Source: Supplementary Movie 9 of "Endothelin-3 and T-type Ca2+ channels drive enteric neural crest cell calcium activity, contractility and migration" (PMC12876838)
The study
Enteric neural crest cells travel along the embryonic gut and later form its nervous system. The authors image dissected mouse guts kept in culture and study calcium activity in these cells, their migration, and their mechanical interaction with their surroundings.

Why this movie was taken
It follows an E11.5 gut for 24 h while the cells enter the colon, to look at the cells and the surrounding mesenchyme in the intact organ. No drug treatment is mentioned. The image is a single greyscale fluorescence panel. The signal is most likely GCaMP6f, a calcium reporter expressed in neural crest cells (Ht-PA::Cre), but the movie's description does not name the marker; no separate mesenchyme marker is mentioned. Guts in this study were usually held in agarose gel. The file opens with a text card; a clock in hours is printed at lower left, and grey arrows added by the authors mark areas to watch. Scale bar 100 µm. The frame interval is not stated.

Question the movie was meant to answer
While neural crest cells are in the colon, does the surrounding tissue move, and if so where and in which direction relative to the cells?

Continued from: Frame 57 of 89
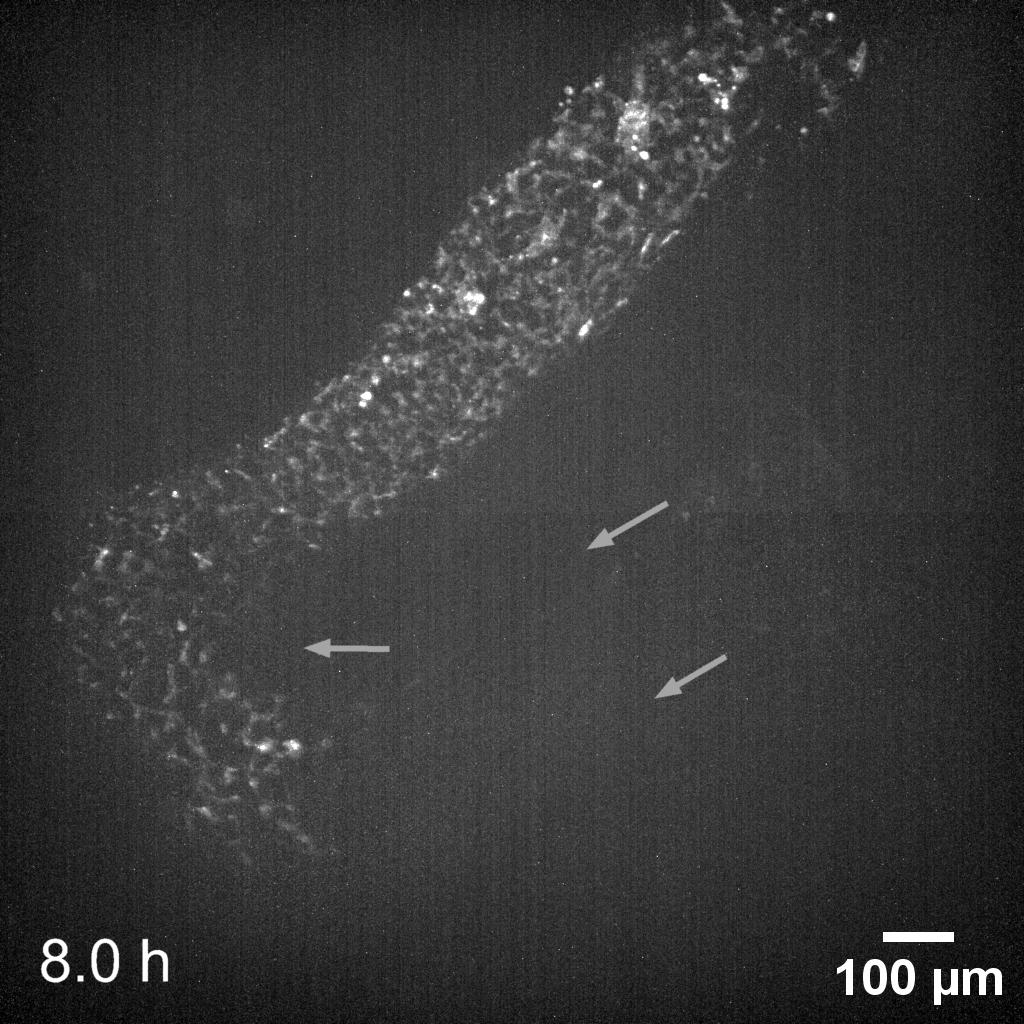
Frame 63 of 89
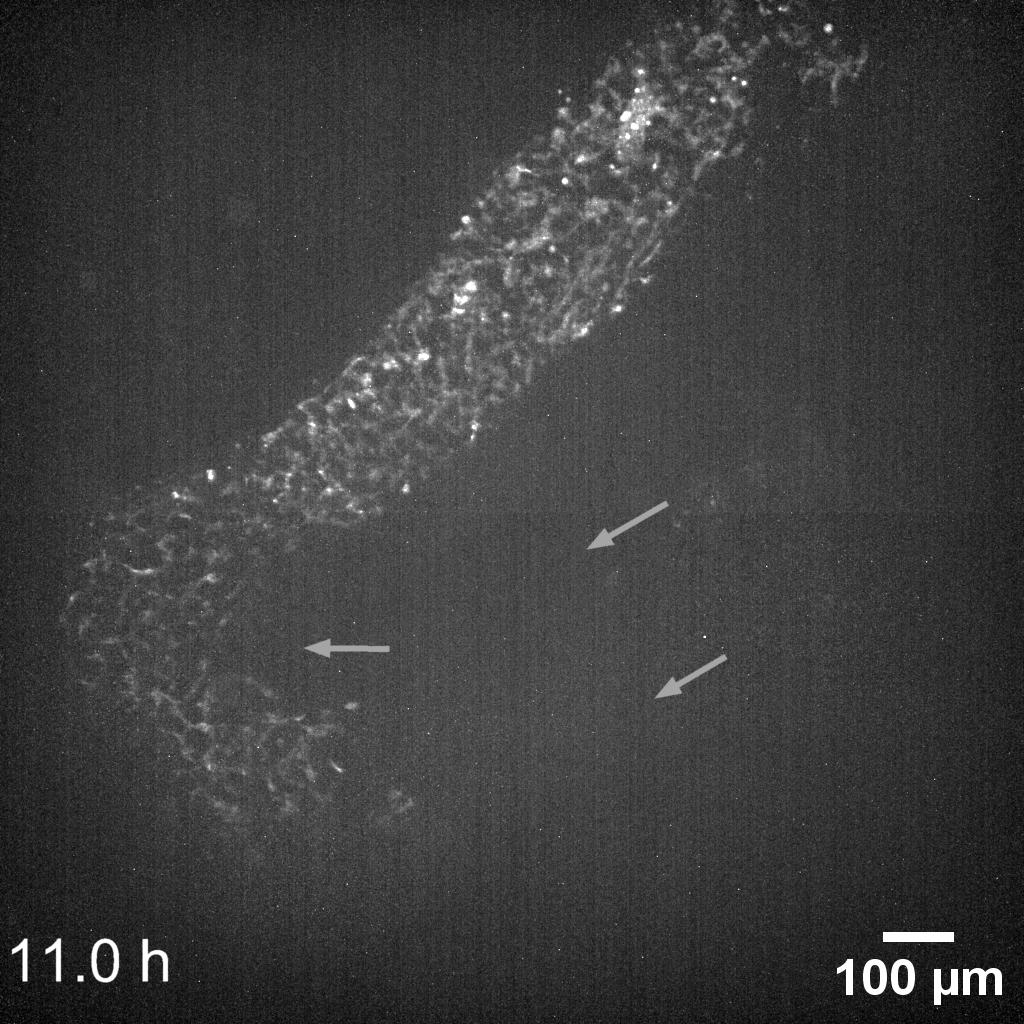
The ENCCs now establish a clearer foothold beyond the caecal network, probably in the most proximal colon. A small branched group lies about 70–80 µm ahead of the main network. It appears faintly at 9.5 h, more than 100 µm beyond the tip seen at 9.0 h. That jump is too fast for crawling, so dim or deeper cells probably were already there and became visible. The group stays in place to 11.0 h. The strand that seemed a secure tip at 8.0 h does not persist, so I overstated its stability. The colon-facing edge behind gains only about 30 µm while its strands rearrange into a finer mesh.

In the ileum, more strands along the inner border run parallel to the gut, perhaps through contact remodelling or tissue guidance. The bright clusters flicker with little displacement.

The few traceable specks in the colonic haze shift by roughly 10–15 µm at most, without a shared direction, so backflow remains undetected.

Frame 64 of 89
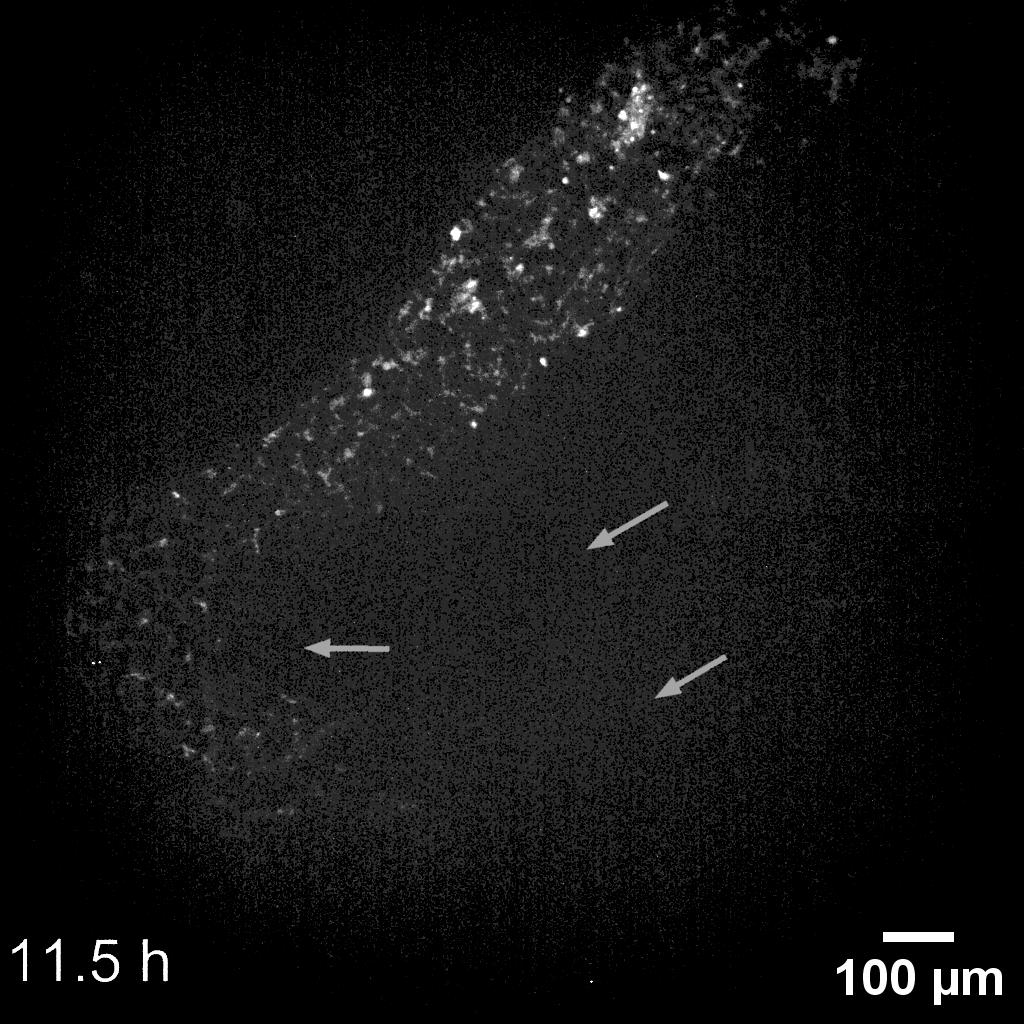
The ENCCs have probably not lost their network this half-hour. The background falls along with the fine strands, even outside the gut, so a change in imaging or display contrast explains the sparser look better than cell loss or a collective drop in calcium.

The landmarks that remain support this. The large ileal cluster, the edge cell and several cells along the inner border keep their positions, so the organ has not shifted appreciably. Against the general dimming, a few ileal cells or small groups become brighter: one cluster in the middle of the tube and single cells near the inner border. Their independent brightening is compatible with intermittent calcium activity, though movement into focus could also contribute.

At the front, the small group beyond the caecum persists only as a faint trace near its earlier place, so neither advance nor retreat can be claimed. The colonic specks are lost, leaving mesenchymal backflow untestable over this interval.

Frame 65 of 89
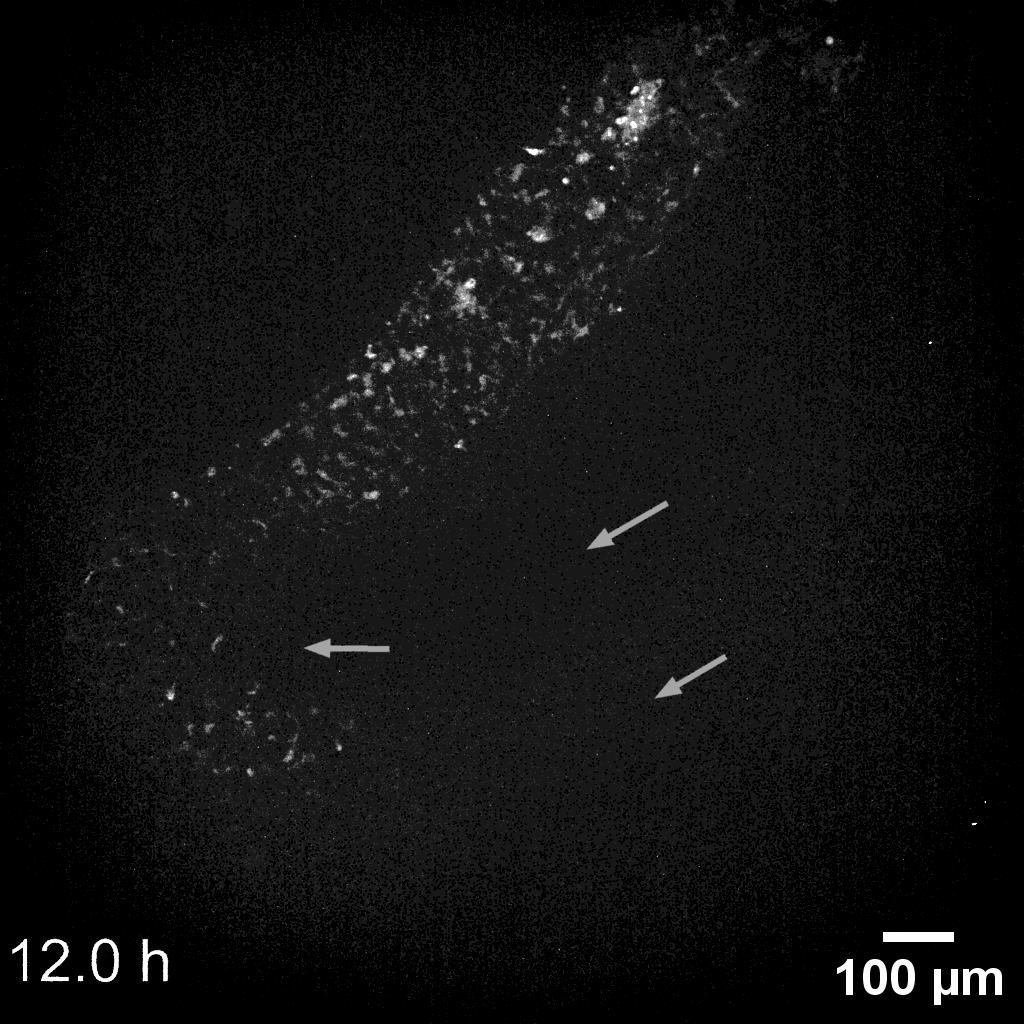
The ENCCs hold their overall territory while signal shifts among individual cells. In the ileum, a very bright cell on the outer border disappears and an elongated one lights up about 160 µm farther back, too far to crawl in 30 min; separate cells probably changed calcium level. A branched group in mid-tube becomes a compact bright cluster almost in place, through calcium change, local contraction or both. The large clusters stay within a few micrometres, so lateral organ drift is small.

Near the caecum, fine mesh gives way to short, separate cell-like segments. Cells may have loosened contacts, but a different focal depth could also reveal bodies rather than connecting processes. The caecal network remains sparse as the background darkens again. A bright cell on its colon-facing edge lies where faint signal already existed, so no advance is established, and the group beyond is no longer detectable.

Halfway through, no colonic feature can be followed near the arrows, so backflow remains untested.

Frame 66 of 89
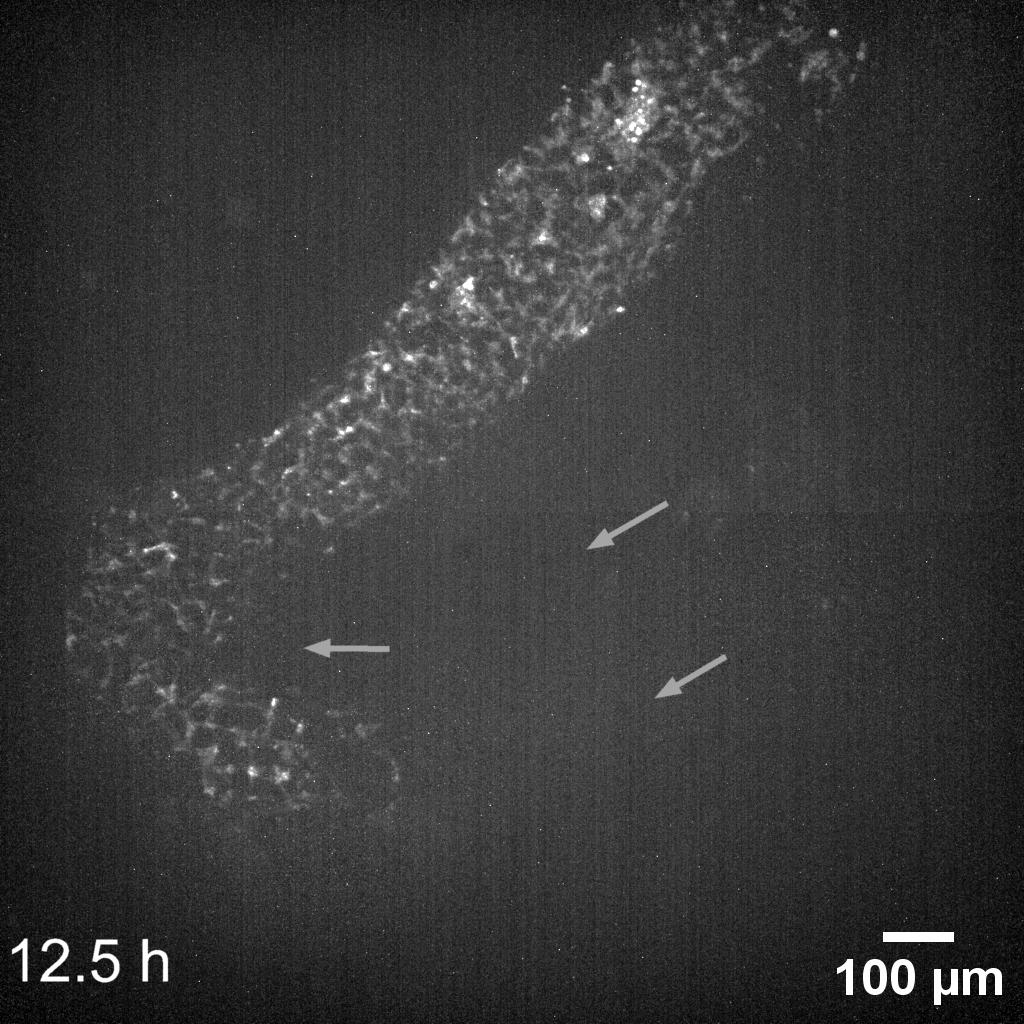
The ENCCs still form a continuous, interconnected network from ileum to caecum, so their chains did not break up around 12 h. The mesh reappears everywhere at once as the background rises even outside the gut, which points to imaging or display contrast rather than half an hour of regrowth or a collective calcium rise. The loosened contacts I suggested at 12.0 h were therefore probably only the loss of dim processes.

The large ileal clusters and edge cells hold position. One elongated cell on the outer ileal border disappears and another brightens in the caecal bulge, compatible with independent calcium changes.

At the front, the foothold persists: a faint, curved strand reaches about 120 µm beyond the main network, probably cells linked in a loop in the proximal colon. With the previous frame so dark, its advance cannot be timed.

A few faint colonic specks return, but have no partners at 12.0 h, so backflow remains untested over this interval.

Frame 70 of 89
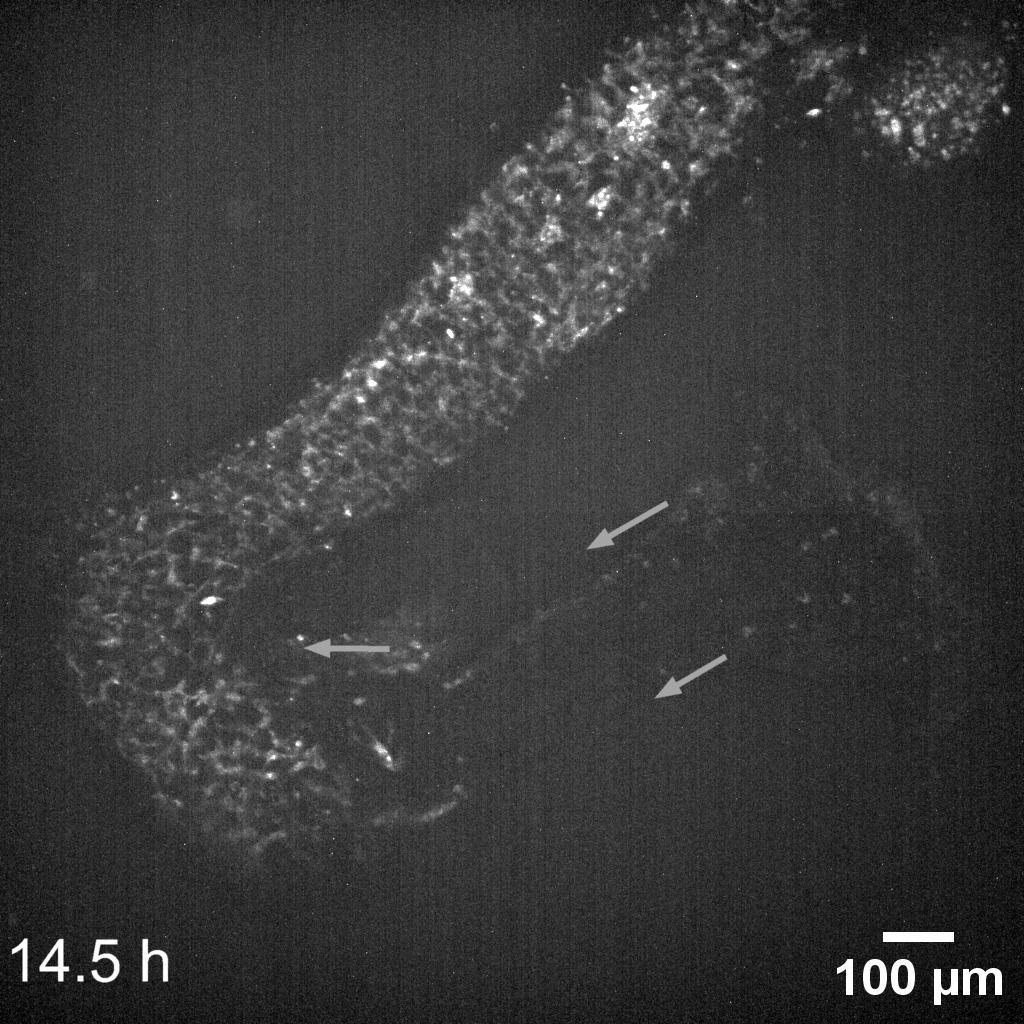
The ENCCs' foothold in the proximal colon proves larger than earlier frames showed, but this is mostly newly seen territory rather than a sudden invasion. From 12.5 to 14.0 h, the curved strand ahead of the caecal network stays nearly in place. At 14.5 h, separate chains appear on both sides of the colon's entrance, one ending about 90 µm beyond that strand. A distant gut segment and the colon's outline emerge at the same moment, so imaging depth or focus probably changed. My earlier front positions may therefore have missed deeper leading cells.

These chains lie roughly along the colon's axis, suggesting cells following shared tracks, although some on its inner side could be crossing the mesentery. In the ileum, clusters hold position while a border cell flares at 14.0 h and fades, consistent with calcium activity.

Ahead, of two neighbouring specks in the colon, one barely moves. The other holds its place until 13.5 h, then lies about 20 µm nearer the caecum at 14.0 h. One abrupt step that its neighbour does not share fits a crawling cell, or a different cell lighting up, better than tissue flow. The newly visible specks, perhaps mesenchymal background signal, finally offer landmarks for testing backflow.

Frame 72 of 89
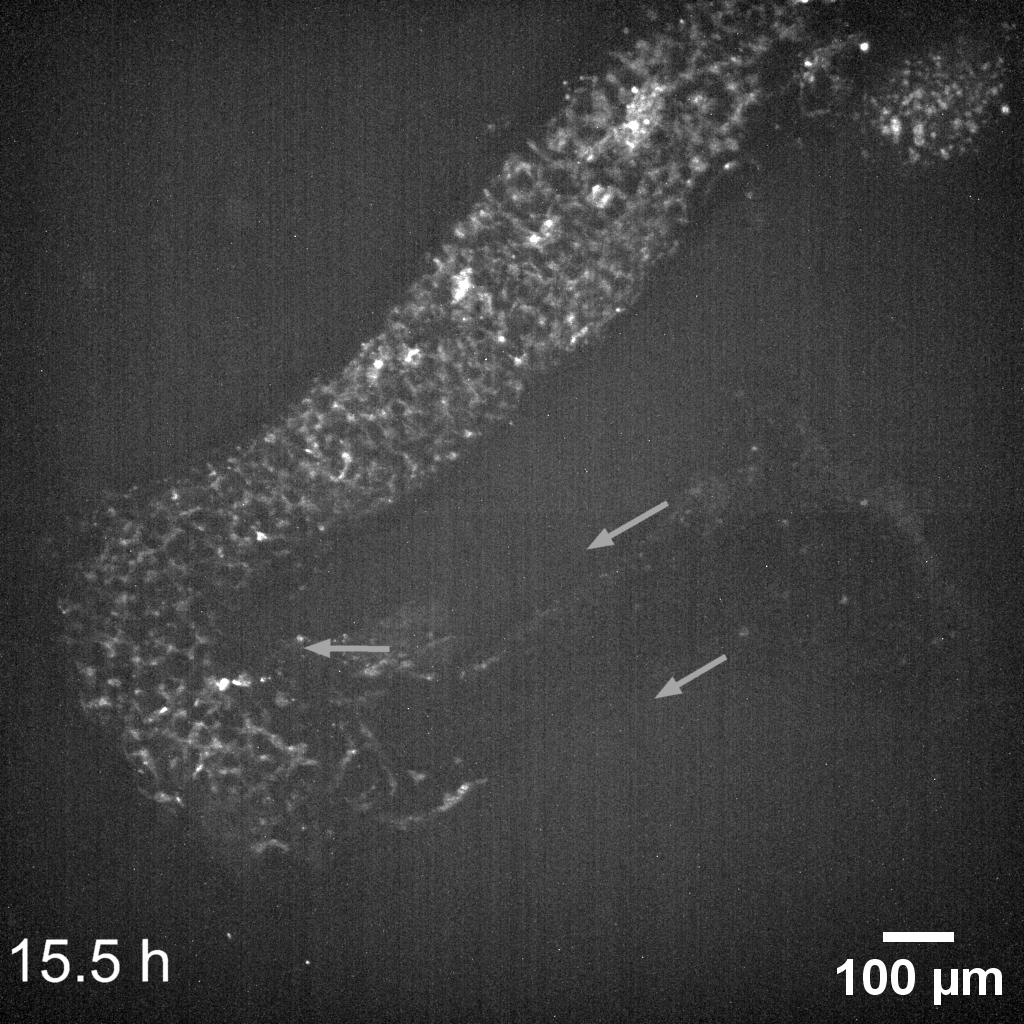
The ENCC chains are now extending along the colon, the first advance here traceable over consecutive time points. The tip of the outer chain barely moves by 15.0 h, when its end cell flares, then gains about 35 µm by 15.5 h as it elongates and dims. A calcium rise before protrusion is one possible reading, but a single flare cannot establish the order or a link. On the inner side, a short strand gains a similar distance. Between these two, one bright elongated cell gives way to thin, looping strands, probably cells making new contacts.

Behind them, the large ileal clusters and a small cell near the inner bend hold position, so the organ as a whole is not drifting. A bright caecal cell vanishes while others light up over 100 µm away, again better explained by signalling than crawling.

In the colon, two specks ahead of the chains, one near the lower arrow, each shift about 8 µm toward the caecum, while one farther away moves less. This direction fits backflow, but over one hour the shift is only a little larger than the measurement uncertainty.

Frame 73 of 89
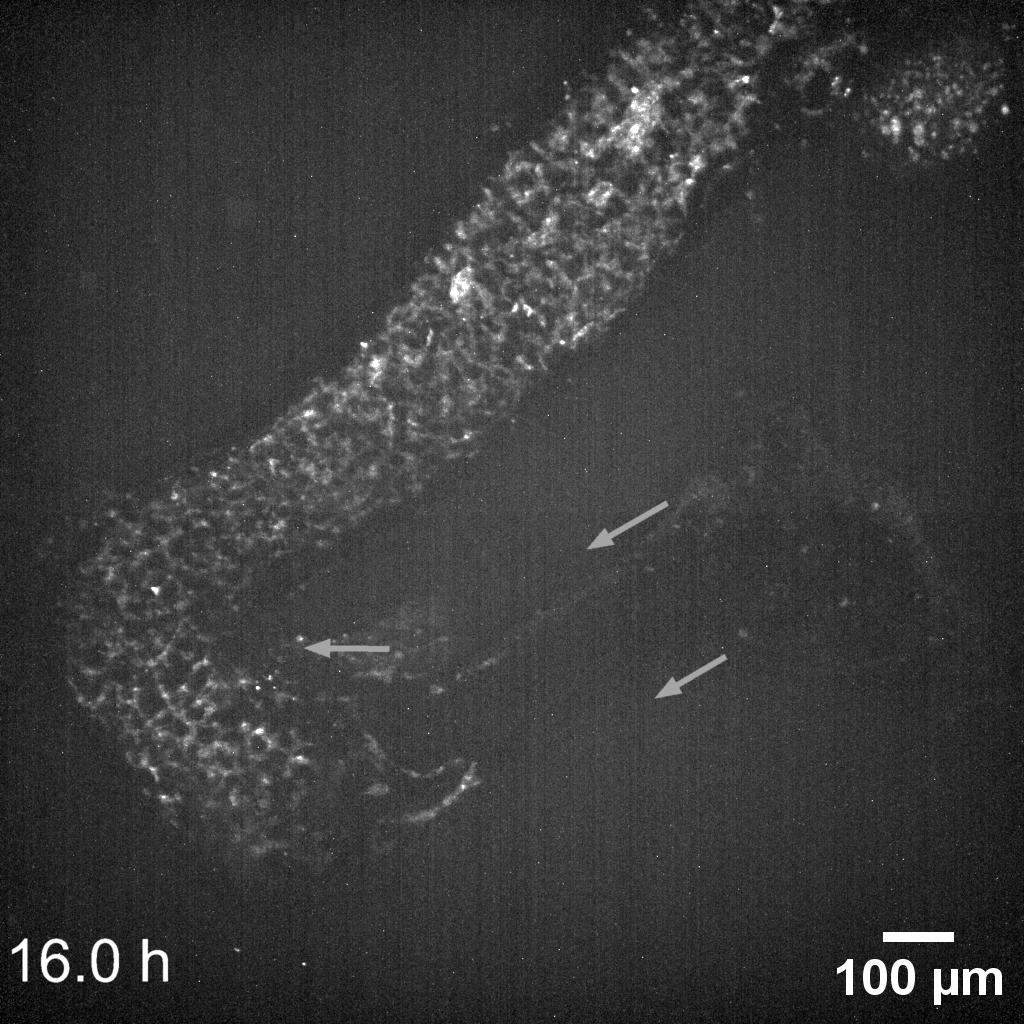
The ENCC front in the proximal colon is now reorganising its contacts rather than advancing. The outer chain's tip swings about 25 µm toward the colon's inner side without gaining length along the axis, and thickens as a second strand curves in toward it, so the two now converge. Probably the leading process turned toward cells of a neighbouring chain and began to make contact. The advance seen at 15.5 h was therefore followed by a turn, and looks more like probing than a steady march of cell bodies. The inner strand barely moves.

In the caecum, the network forms clearer loops, though dim processes may simply be easier to see. Several ileal cells and clusters fade in place while a separate pair lights up mid-tube, again favouring calcium activity over migration.

The two clearest specks in the colon stay within about 5 µm. The slight caecum-ward shift does not continue in this half-hour, so backflow remains unproven.

